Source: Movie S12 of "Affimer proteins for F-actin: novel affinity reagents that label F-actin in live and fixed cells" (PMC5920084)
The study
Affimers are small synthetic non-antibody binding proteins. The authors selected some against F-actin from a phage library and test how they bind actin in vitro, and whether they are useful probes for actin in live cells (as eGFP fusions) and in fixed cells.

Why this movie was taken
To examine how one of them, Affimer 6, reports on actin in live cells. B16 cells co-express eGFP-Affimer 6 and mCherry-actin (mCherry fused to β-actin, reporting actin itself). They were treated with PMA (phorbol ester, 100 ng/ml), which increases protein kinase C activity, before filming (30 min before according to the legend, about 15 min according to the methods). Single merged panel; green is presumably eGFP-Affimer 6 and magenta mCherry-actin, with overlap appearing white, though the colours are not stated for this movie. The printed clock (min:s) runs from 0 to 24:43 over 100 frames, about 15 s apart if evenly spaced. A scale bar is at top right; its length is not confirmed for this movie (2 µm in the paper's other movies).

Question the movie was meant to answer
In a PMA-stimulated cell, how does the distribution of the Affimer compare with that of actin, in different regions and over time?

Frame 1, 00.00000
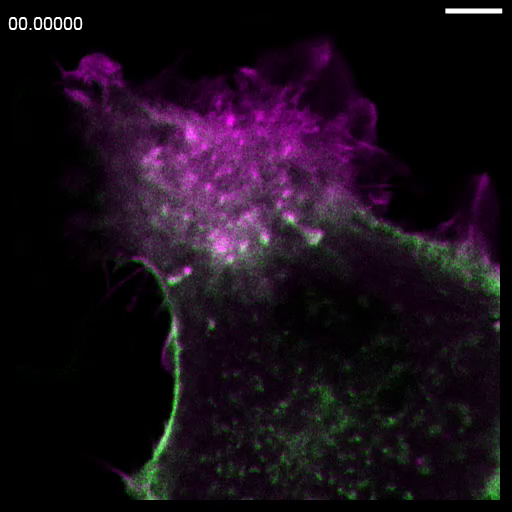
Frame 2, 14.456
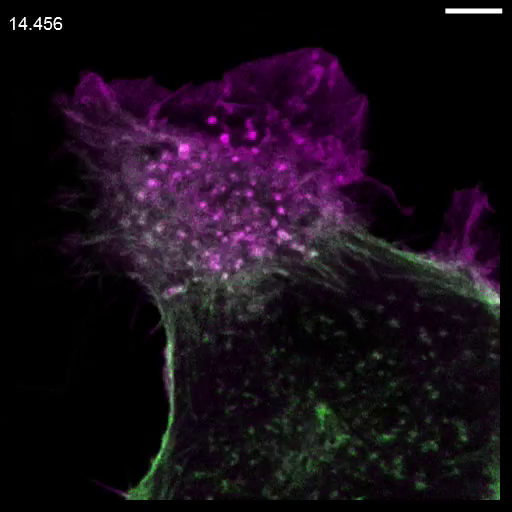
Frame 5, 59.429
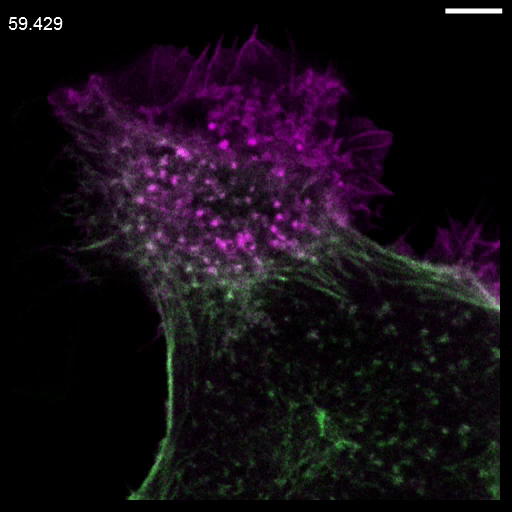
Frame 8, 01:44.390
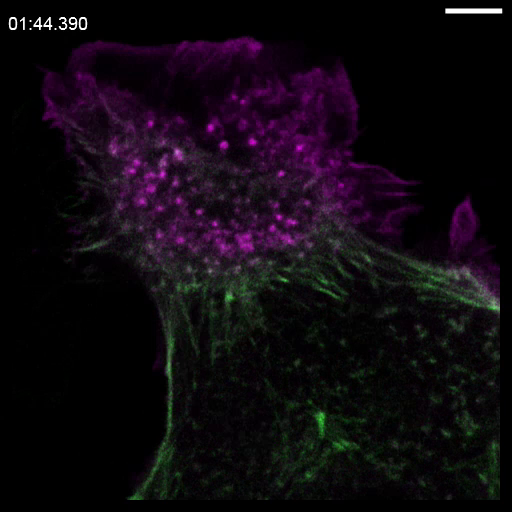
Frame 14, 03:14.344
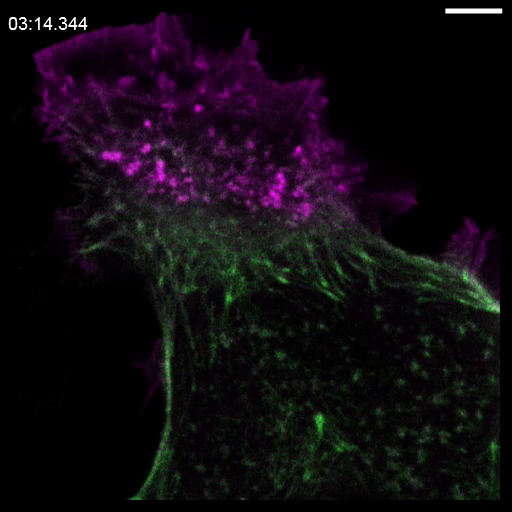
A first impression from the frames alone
Exclusion looks reciprocal: mCherry-actin may also under-report the Affimer-rich structures. Seen: sheets carry almost no Affimer, but the cable, basal bundles, cell-body puncta and much of the late arc network also carry strikingly little mCherry-actin, most clearly in the cable around 04:29-05:29. Thick edge cables and bundles are usually dense in F-actin, so a probe merely missing dynamic actin would leave them bright in mCherry-actin too. Established from other work: fluorescent-protein-tagged actin does not incorporate equally into all filaments, and formin-built filaments can discriminate against it; actin isoforms can also sort between networks. Inference: the ratio may combine Affimer exclusion from branched networks with exclusion of tagged beta-actin from formin-built ones. The notes treat mCherry-actin as the complete reference; this pattern questions that. Display scaling could produce part of it.

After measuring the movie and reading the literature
Tagged actin is present in the Affimer-rich cable
In this one cell, the cable and bundles that look pure green in the merge also contain tagged actin, so the two labels do not exclude each other, but the movie cannot show whether tagged actin under-reports those structures.

The test that would settle this finding, total F-actin stained in the same cell, does not exist in the movie or in the figures examined. No formin or isoform test exists either. What follows is one cell in display units.

The first reader saw green cables, bundles, puncta and arcs and inferred that mCherry-actin is missing from them much as the Affimer is missing from the ruffles. Separating the colours shows tagged actin in all four. An mCherry peak sits on the Affimer peak in the cable. It is at least twice the adjacent interior in 74 of 74 frames tested, even after an assumed 20% bleed-through is removed; with 30% removed this fails late in the movie. The two channels match at r about 0.9 in puncta and bundles and 0.82-0.85 in the late arcs, and the match disappears when one channel is shifted. The paper's Figure 9 had already shown the cable and fibres in its separate mCherry panels.

That is as far as the pixels go. I first thought the cable was as bright in mCherry as the sheets. Unblurred and uncorrected, it exceeds the sheet median in 23/23 early frames, but only 14/26 and 12/25 later. Removing 20% bleed-through gives 16/23, 5/26 and 0/25; also subtracting background gives 5/23, 1/26 and 0/25. A blurred test gives 17/60. So the cable is usually dimmer than sheets after correction, and a partial shortage of tagged actin cannot be excluded. Nor is it shown: a narrow cable and a broad folded ruffle fill the optical section differently, and Affimer gain alone gives the same ratio.

The sheets remain the more extreme case: Affimer changes there by only 4-10% of the mCherry change. I think a one-sided Affimer bias with independent colour scaling is likeliest, but its cause, stable-filament preference or slow exchange, is untested. At 04:29-05:29 Affimer rises more than mCherry rather than mCherry vanishing, and the field-wide drop at frame 24 looks like focus or display. The twofold late fall in the cable ratio exceeds that in the body and is unexplained.

The general concern is known: actin probes, including GFP-actin and Affimers, distribute unevenly, and beta-actin is relatively richer in lamellipodia than in stress fibres. Near-complete reciprocal exclusion is contradicted for this cell; partial under-reporting remains open.

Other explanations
1. Tagged beta-actin partly under-represented in cable and bundles, in addition to the Affimer bias (about 25%). For: corrected cable mCherry below sheet median in most frames; falling ratio; beta-/gamma-actin ratio higher in lamellipodia and filopodia than in stress fibres in HT1080 cells (PMC10957077). Against near-complete exclusion: mCherry enriched over the interior in 74/74 frames with up to 0.2 bleed-through removed. Optical sampling of a narrow cable against a broad folded sheet could also dim it. Nothing shows formins built the cable.

2. eGFP bleed-through supplies most of the cable's red (about 10%). For: r about 0.9; with 0.3 removed the late enrichment largely vanishes. Against: red/green varies 0.26-0.62 over time and about 0.3-0.9 among puncta in one frame. If display gain is constant, the lowest slopes cap bleed-through near 0.26; they do not measure it. Compression can copy fine brightness detail between colours; the figure's separate panels argue against that as sole cause.

3. Focus or display change: likely for the synchronous bright and dim episodes; cannot explain the lasting regional ratio.

4. mCherry bleaching: probably contributes to the late fall, but the cable falls more than the body. That remainder is unexplained.

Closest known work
PMC10957077 (IntAct; passages opened), nearest to the reader's mechanism: beta-actin is relatively richer in lamellipodia and filopodia than in stress fibres; some modified actins are rejected by formins; internally tagged yeast actin was not seen in formin-built cables. Differs: internal tags and antibodies, no mCherry fusion or Affimer.

PMC5920084 (source; passages opened): same cell, Affimer excluded from ruffles, co-localised elsewhere.

PMC7688639 (passages opened): states that GFP-tagged actin, Affimers and other probes are not evenly distributed among actin structures, citing the source paper.

PMC10976963 (passages opened): some actin-binding DARPins favour stress fibres over lamellipodia, correlated with binding kinetics.

PMC3192770 (passages opened): GFP-actin resembled phalloidin more than Lifeact did, in Dictyostelium; mild evidence against.

Cited in a check but not read: Belin 2014, Yamashiro 2019. What is left as new: only these ratio measurements on one published cell.

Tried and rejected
My first claim, that the cable is comparable to the sheets in mCherry, was dropped: it holds in 23/23 early frames uncorrected, but 5/23 after background and 0.2 bleed-through correction, and in 0-7 of 26 and 0-2 of 25 background-subtracted later frames; blurred, 17/60. Unblurred peaks were compared with a sigma-2 sheet median, so the two are not perfectly matched.

Bleed-through from lowest slopes: upper bound only. A display non-linearity was not established: ratio against brightness r = -0.46 in cable, -0.14 in body, frames 1-40. Other movies cannot test the ratio. Searches did not return the primary formin-filtering paper, so that mechanism rests on a check's passages.

